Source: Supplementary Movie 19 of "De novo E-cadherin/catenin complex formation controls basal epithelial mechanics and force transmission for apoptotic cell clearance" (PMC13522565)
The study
The authors make a subset of cells die in early zebrafish embryos and film how the surface epithelium deals with them, testing the roles of E-cadherin and its catenin partners. Earlier work showed that this epithelium can take up dying cells and can push them with protrusions called epithelial arms.

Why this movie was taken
It compares a control embryo (left) with one injected at the one-cell stage with mRNA for α-cateninΔABS-mCherry, an α-catenin lacking its actin-binding site (right). Top row: surface epithelium; bottom row: embryo interior. Cyan is Lifeact-GFP (F-actin). Red is Lyn-tdTomato, a membrane marker co-expressed mosaically with the pro-apoptotic protein Bax, so it marks cells induced to die; the mutant's mCherry tag might also add red on the right. Live confocal imaging; the printed clocks (apparently h:min:s) run from 0 to 02:59:02 (left) and 02:55:52 (right). The scale bar length is not stated in the available text.

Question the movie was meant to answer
Where are the red cells and fragments over time in the epithelium and interior, how do they move, and do the two embryos differ?

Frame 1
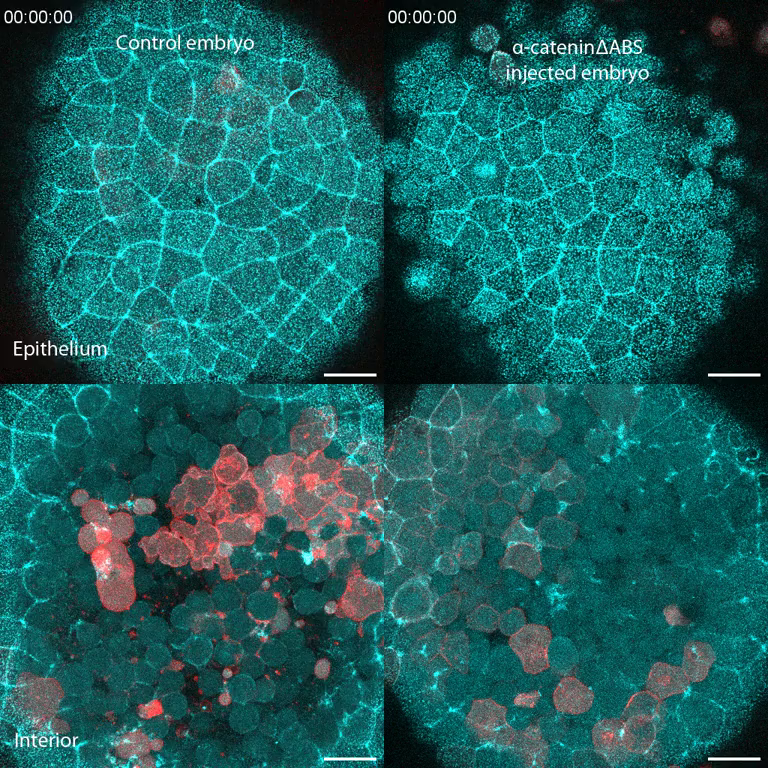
The zebrafish blastula is a mound of loosely packed, motile deep cells covered by a one-cell-thick surface epithelium, the enveloping layer. E-cadherin joins neighbouring epithelial cells, and β- and α-catenin link it to F-actin, so that tension passes from cell to cell. Earlier work showed that this epithelium also clears dying cells, engulfing them and pushing them with actin-driven epithelial arms. α-cateninΔABS can still join the adhesion complex but cannot hold actin, so it probably competes with the normal protein. The test is whether uptake and pushing need that link.

In the control, Lifeact outlines a continuous epithelium of polygonal cells, with almost no Lyn-tdTomato at its surface. Inside, Bax-expressing cells form large clusters: many keep intact membranes, some are lobed as if blebbing, and small fragments already lie between rounded deep cells, so death has begun.

The injected embryo has F-actin-lined junctions centrally, with separate round discs around the edge. These could be poorly attached cells, or the domed tops of cells cut by the focal plane where the embryo curves away. Its interior red cells are fainter, more scattered and mostly whole, with few fragments. The red is confined to one side and to individual cells, including some epithelial cells at the rim. Mutant mRNA given at the one-cell stage should spread everywhere, so this is probably mostly Lyn-tdTomato. The embryos start with different loads of dying cells. One frame cannot show uptake or pushing.

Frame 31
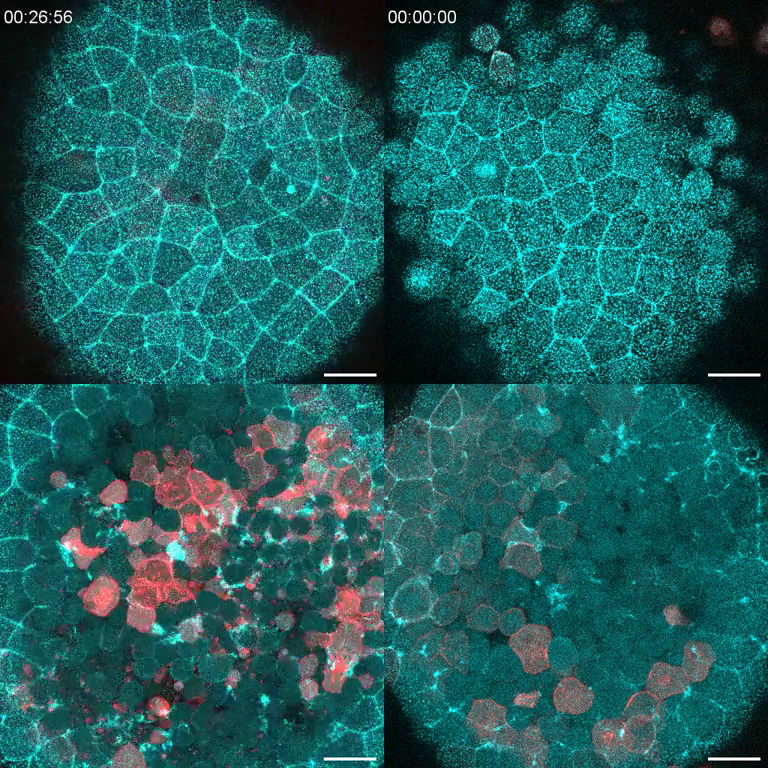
In the control, the dying population is coming apart while F-actin builds up around it. The large cluster of Bax-expressing cells and the neighbouring column of rounded cells shift toward each other over the first 11 minutes, then separate into smaller groups with unlabelled deep cells in the gaps. Some red cells become more angular or lobed, and small fragments remain scattered between deep cells. Lost adhesion, blebbing and jostling by motile neighbours could all contribute.

Lifeact-rich patches multiply between the deep cells bordering the cluster, and by 19 minutes a bright crescent hugs one red cell. These could be phagocytic cups, epithelial arms seen in cross-section, or the contracting cortex of the dying cells themselves; no cargo is clearly traced into an epithelial cell yet.

The surface epithelium stays continuous and almost free of Lyn-tdTomato, so the disturbance remains internal. The mutant recording is still held at time zero, so its unchanged appearance says nothing about its behaviour.

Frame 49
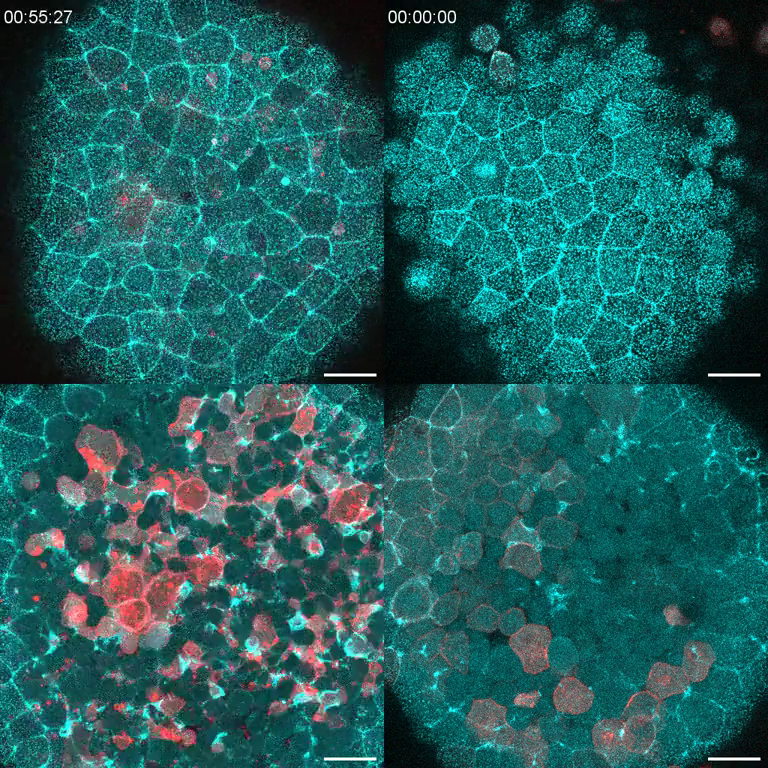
In the control, the surface epithelium now seems to be taking up debris. From about 36 minutes, small Lyn-tdTomato bodies accumulate within the outlines of several separate epithelial cells; by 55 minutes some are round, like phagosomes holding apoptotic fragments. Fragments pressed against the epithelium's underside would look similar, and no cup is seen closing. One central patch is broader and more diffuse, so it may instead be a labelled cell in or just below the layer. The F-actin junctions stay continuous, so any uptake does not open the sheet.

Below, the Bax population goes from compact clusters to dispersed pieces. The upper cluster draws out into a chain by 41 minutes and breaks up, while a lower group of large, rounded cells persists. Angular red pieces wedge between unlabelled deep cells, often beside Lifeact-rich patches. Fragmentation and jostling probably both spread them; pushing by epithelial arms is possible, but no arm can be traced.

The mutant recording is still at time zero.

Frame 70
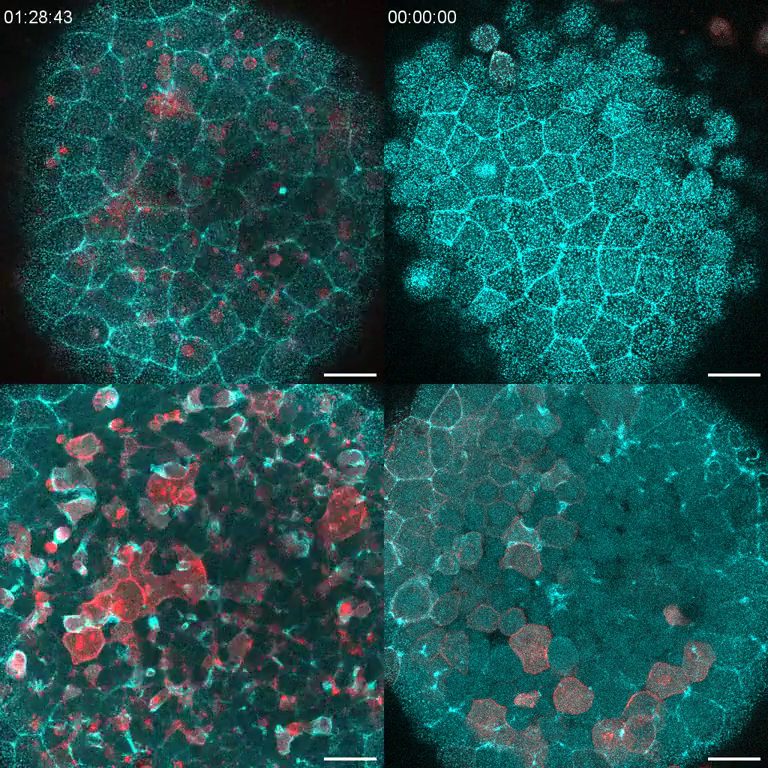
The control epithelium keeps accumulating dying-cell debris, now in many cells at once. Round Lyn-tdTomato bodies multiply across the sheet, many lying inside junctional outlines and persisting, as expected of phagosomes, though no cup is seen closing. A second, granular patch develops from about 61 minutes and remains beside the earlier one. These patches could be clustered debris or labelled material just beneath the layer. F-actin junctions remain continuous, so the load builds without visible loss of the barrier.

Inside, medium-sized Bax-expressing cells give way to smaller, scattered pieces, many capped or ringed by Lifeact. A few large red cells persist, changing shape and contacts, so death is asynchronous or some cells resist Bax. Fragments move among the deep cells, but no epithelial arm can be traced pushing them. The central darkening at 1:28 was absent one time point earlier and affects both planes, so it is probably optical and should not be read as clearance.

The mutant recording is still at time zero.

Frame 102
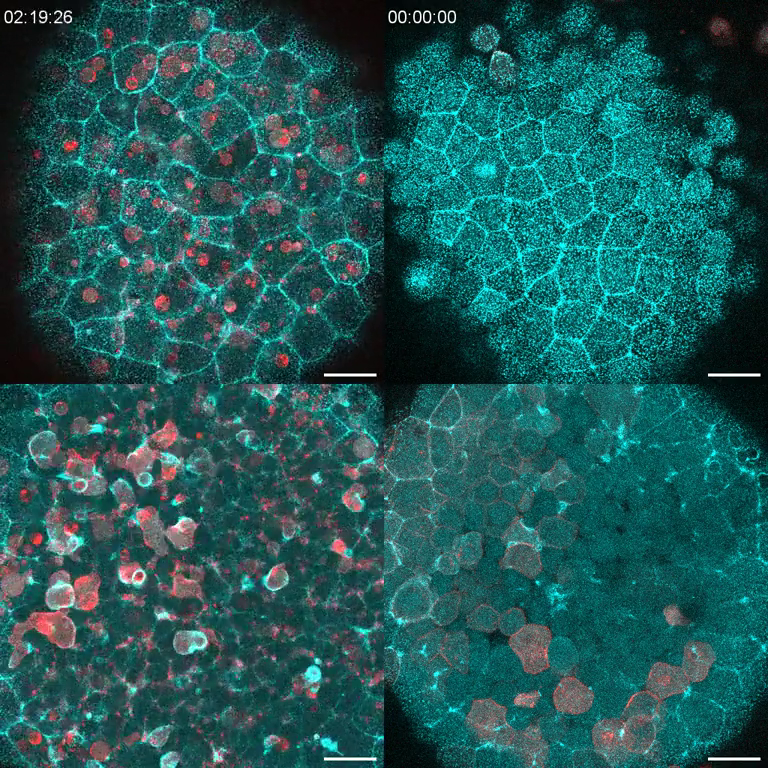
The control epithelium now carries its heaviest debris load so far, consistent with continued uptake from below. Lyn-tdTomato bodies have become larger and brighter, and many epithelial cells hold several, often grouped within one junctional outline. Fusion of phagosomes, or repeated uptake by the same cell, could both produce this. The two diffuse patches have given way to discrete round bodies, which fits debris being packaged, although labelled material could also have left the plane. Junctions remain continuous, so the loaded cells still hold together.

Inside, the last large Bax-expressing chain persists until about 1:54, then breaks up by 2:11. Large red cells are now fewer, mostly on one side, while fine fragments lie between closely packed deep cells. Several round bodies wear Lifeact rings or crescents, suggesting phagocytic cups or contracted cortex; no arm is traceable. The central darkening had gone by 1:30, one time point later, so it was optical.

The mutant recording is still at time zero.

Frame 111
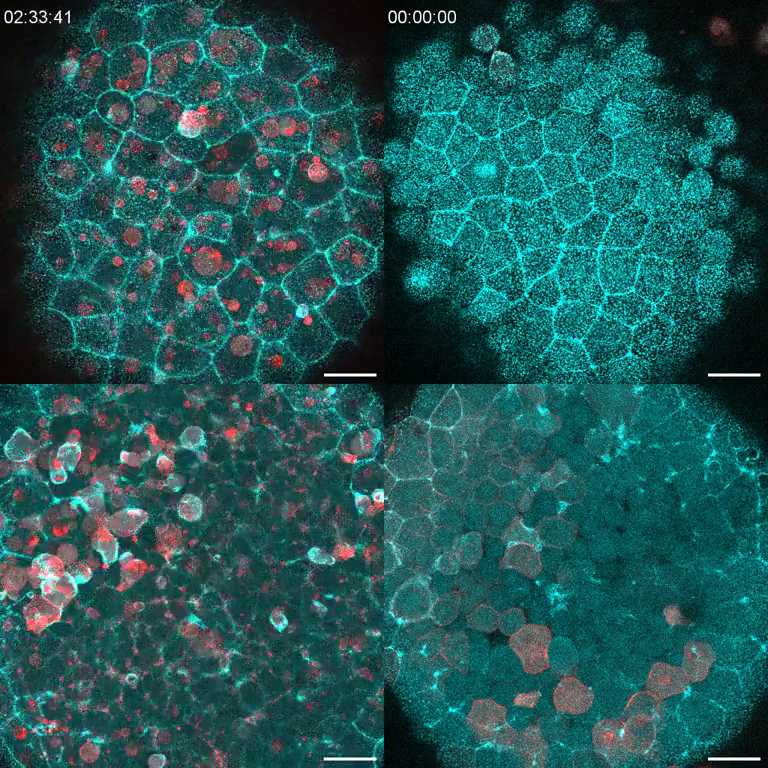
The control epithelium now acquires larger pieces, each with a brief burst of actin. Between 2:24 and 2:27, several large Lyn-tdTomato bodies appear within epithelial cell outlines wearing Lifeact crescents or rings. The largest sits in a clear space inside its outline at 2:27, with its crescent on the body and no thick actin along the outline; the crescent is gone by 2:29. A second body, lower in the sheet, loses its coat between 2:30 and 2:32. Both stay as round bodies in about the same place. In other phagocytes actin leaves the cup once the phagosome seals, which would fit. Lifeact inside the dying piece, contracting and then collapsing, would look the same. Another body near the upper centre keeps its bright coat. Epithelial junctions remain continuous.

Inside, an isolated large Bax-expressing cell rounds up by 2:24; by 2:27 an intense Lifeact patch and diffuse red granules occupy its site. Abrupt fragmentation fits, although the cell could have left the plane. Surviving large red cells are now mostly confined to one side, many with Lifeact-rich rims, while elsewhere mainly fine debris remains. No arm is traceable.

The mutant recording is still at time zero.

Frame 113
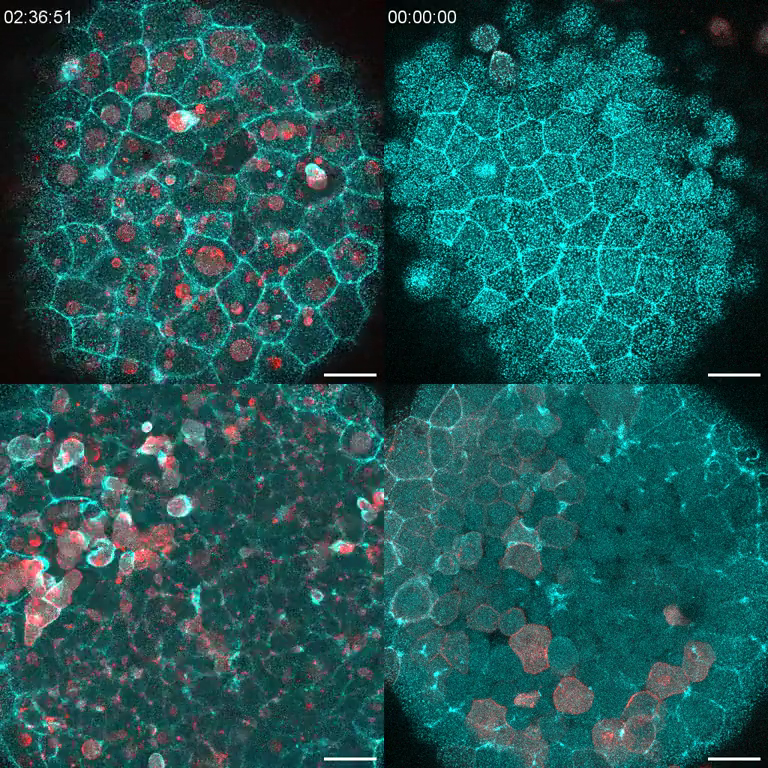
In the control, uptake still looks dynamic at single bodies, with actin reorganising around their cargo. In the epithelium, the ring around one large Lyn-tdTomato body condenses into a thick cap on one side, and the upper-central body keeps its coat only as a patch beside the exposed debris. A smaller body lower in the sheet loses its adjoining Lifeact patch by 2:36 but remains, again as expected if actin disperses after a phagosome seals. Caps could equally be debris contracting its own cortex. Junctions stay continuous.

Inside, one isolated round Bax-expressing cell changes from an even Lifeact rim to a crescent and shifts a fraction of its diameter away from that side. Pushing by a neighbour would put actin there, but so would the cell's own polarised cortex. A long curved Lifeact band also appears near the red group; it could be an epithelial arm or a cell border. The remaining group stretches and tapers, its cells still attached.

The mutant recording is still at time zero.

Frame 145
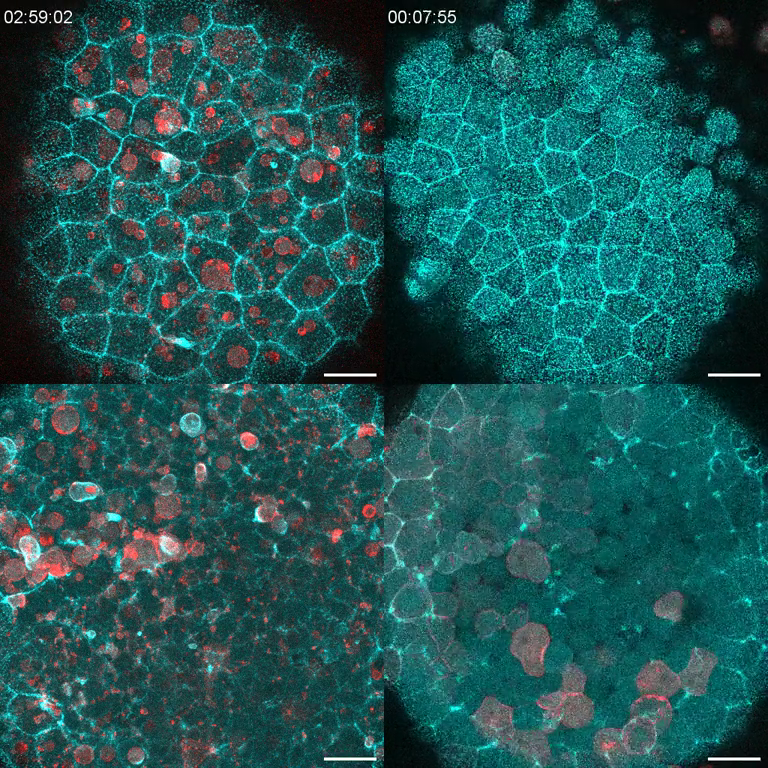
In the control, dying pieces held by the epithelium are still mechanically active, and one deeper piece is now moved with actin behind it. The upper-central body sits in a rounded clear space within one epithelial outline from 2:43. Its Lifeact cap lies on one side at 2:44, on the opposite side by 2:47 and below by 2:51, mostly trailing as the body circles; a full coat at 2:54 is gone by 2:57. The same body shows in both planes, so some red bodies in the interior view are already in the epithelium. A second body is bare by 2:40, folds into a bean with a complete Lifeact rim at 2:51, and is round and bare by 2:54. A coat that wanders and returns is not a single phagocytic cup. Contraction of the piece's own cortex fits, as does repeated actin assembly on a closed phagosome, seen in macrophages (PMC2920849).

Deeper, one red body gains Lifeact at 2:49 and then travels about two and a half of its diameters away from the cluster by 2:59. Lifeact stays mainly on its trailing side, and a thin strand runs back from it at 2:54. This is the best candidate yet for pushing by an epithelial arm, though self-propelled blebbing remains possible.

The mutant recording has started. Over its first eight minutes, whole red cells change shape and contacts with few fragments, and central junctions persist.

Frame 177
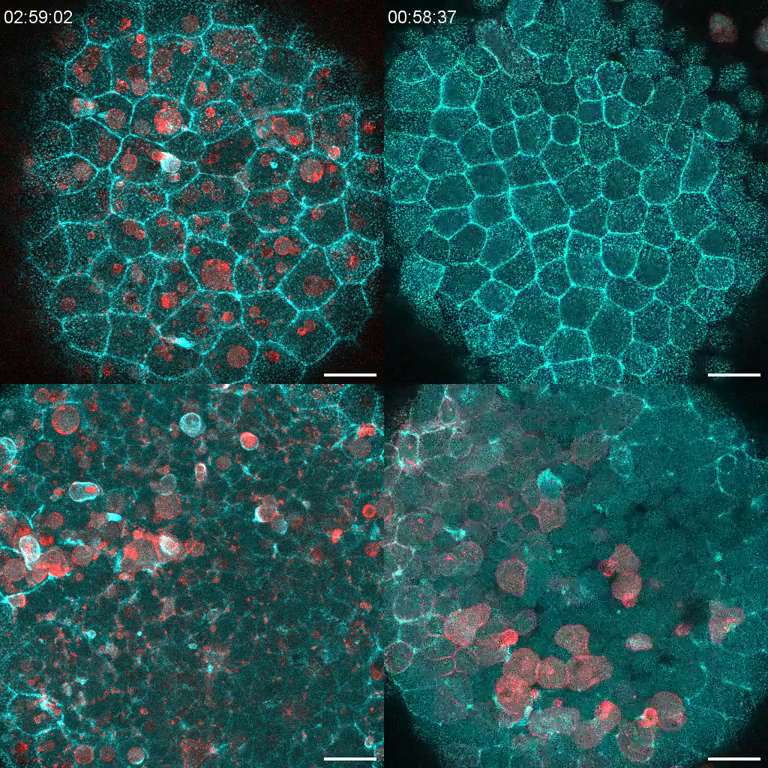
In the mutant embryo, the surface epithelium is tightening while the Bax-expressing cells only begin to fall apart. F-actin concentrates into sharper, more continuous junctions as the speckled apical Lifeact fades, though a slightly deeper focus could add to this. Several previously separate edge discs now sit within the network, as expected if they were domed tops of attached cells. Many outlines become smaller and rounder, with bowed junctions. Divisions probably explain some, but weaker actin coupling could also let cells round up.

Inside, whole red cells gather into a cluster by about 25 minutes. Lyn-tdTomato-bright lobes become more obvious by 50–58 minutes, consistent with blebbing, and Lifeact-rich patches appear near some red cells. Few fragments are shed. The labelled area grows and brightens over the hour, so these cells are probably still building up reporter, and perhaps Bax, whereas the control began with a bright, already fragmenting population.

No red bodies are evident in the central epithelium, whereas the control already held about 30 at a similar clock time. Some Lyn-labelled epithelial cells at the rim contain red puncta, which may be their own internalised membrane. With so little debris available, this does not yet demonstrate impaired uptake.

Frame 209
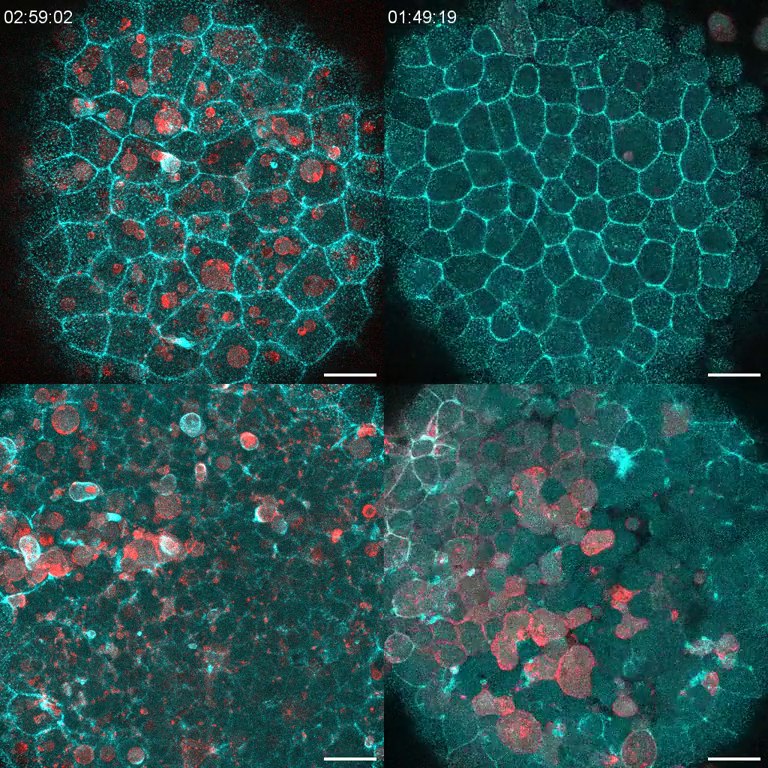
The mutant embryo's surface epithelium can still acquire dying-cell material, but only in traces. A small round Lyn-tdTomato body appears inside one epithelial outline between 1:03 and 1:08, brightens until about 1:27 and is still there at 1:49. A fainter one sits in the cell next to it from about 1:16, and a speck appears beside the first at 1:41. They fit phagosomes, though debris pressed beneath the cells could look the same. The control held about 80 such bodies by 1:32. The F-actin junctions remain continuous, so their persistence does not require every α-catenin molecule to bind actin; endogenous α-catenin may suffice.

Inside, Bax-expressing cells change shape and regroup while remaining mostly whole, and more of them become strongly labelled. One central group forms bright, compact lobes by 1:16 and is reduced to smaller pieces by 1:49, so death progresses locally. Fewer fragments are available than in the control, so scarce uptake could reflect slower death as well as impaired engulfment.

Actin-driven activity is not lost. Near the periphery, an unlabelled, Lifeact-rimmed cell just under the epithelium becomes lobed by 1:35. It is replaced by a spiky Lifeact burst at 1:39–1:41, joined to epithelial borders, that then compacts. This could be an epithelial protrusion, a closing junction or the cell's own collapse; it moves no labelled cargo.

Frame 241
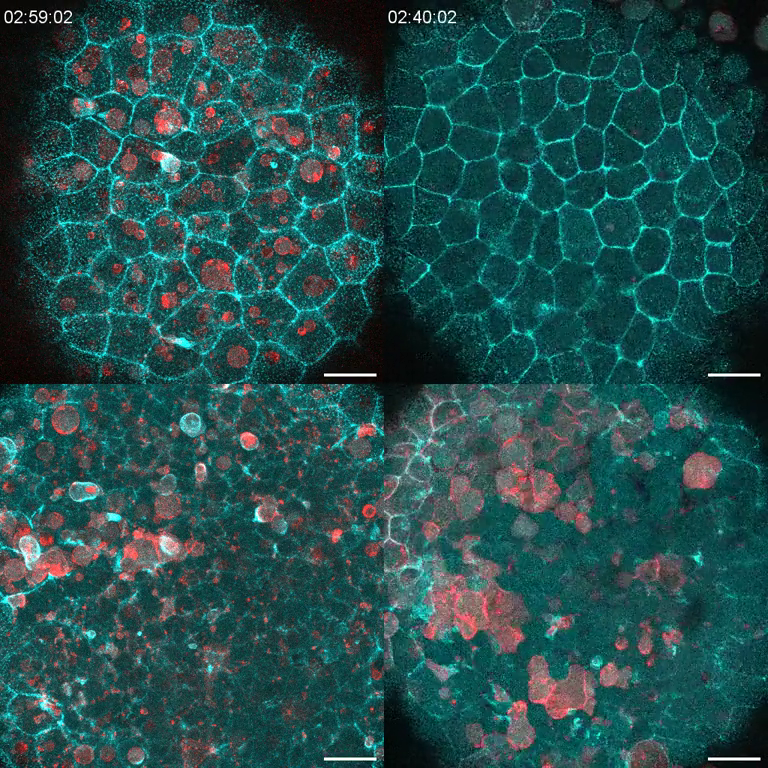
In the mutant embryo, the epithelium near the edge appears to close over cells that it is losing. At 1:49 a rounded cell with little Lyn-tdTomato sits in the sheet, flanked by two small, strongly Lyn-labelled cells. From about 1:55 Lifeact spreads across the rounded cell's surface while all three shrink; by 2:06 only an intense Lifeact spot remains, with neighbouring junctions radiating from it as a rosette that fades by about 2:30. Extrusion or inward loss with contractile closure fits, though no expelled cell is visible. If so, this epithelium can still contract and close ranks, probably through remaining endogenous α-catenin.

Inside, many Bax-expressing cells stay whole and regroup into compact clusters with bright shared membranes, while unlabelled deep cells occupy the space between. Only modest debris appears, whereas the control was largely fragmented by this clock time. The spiky peripheral Lifeact patch breaks up by 2:06 and fades without visibly moving labelled cargo.

The main surface body stays in its epithelial cell past 2:06 and dims from about 2:10, becoming barely detectable by 2:40, so it persisted for over an hour. Digestion would fit that slow fading, as would bleaching or sinking out of the plane. Few others join it, so no debris load builds. Persistent whole cells keep slower death a serious alternative to failed uptake.

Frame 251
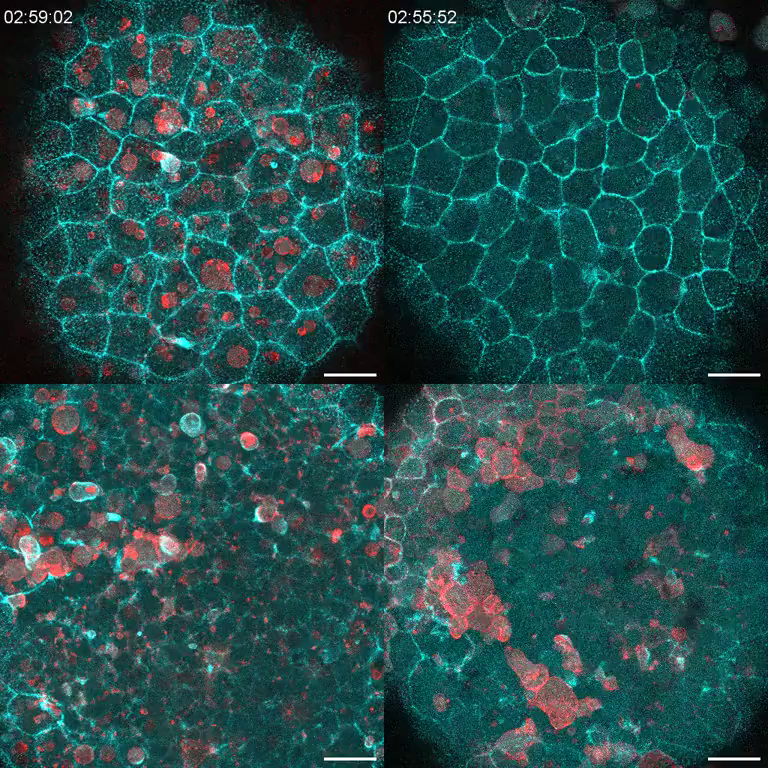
The mutant embryo ends with its dying cells mostly kept inside, and its epithelium almost free of debris. At a comparable clock time, control epithelial cells hold well over a hundred Lyn-tdTomato bodies; here two or three small, faint ones lie within outlines, one of them in place since 2:40. Junctions remain continuous, so the sheet has not failed as a barrier.

Inside, large Bax-expressing cells are still grouped. The lower cluster stretches into a chain, and an isolated round cell becomes elongated and lobed by 2:55 with Lifeact along one edge, probably blebbing. Lifeact-rich protrusions are not abolished: one stays lodged in the left cluster from 2:43, while others flare and fade. A small red body with a Lifeact spike at 2:51 drifts only slightly toward the lower cluster, so it is weak evidence for pushing.

The difference fits impaired uptake when α-catenin cannot hold actin. However, fewer fragments formed here, and bright labelling built up only during the recording, so slower death, unequal Bax dose or embryonic stage remain alternatives in this single pair.

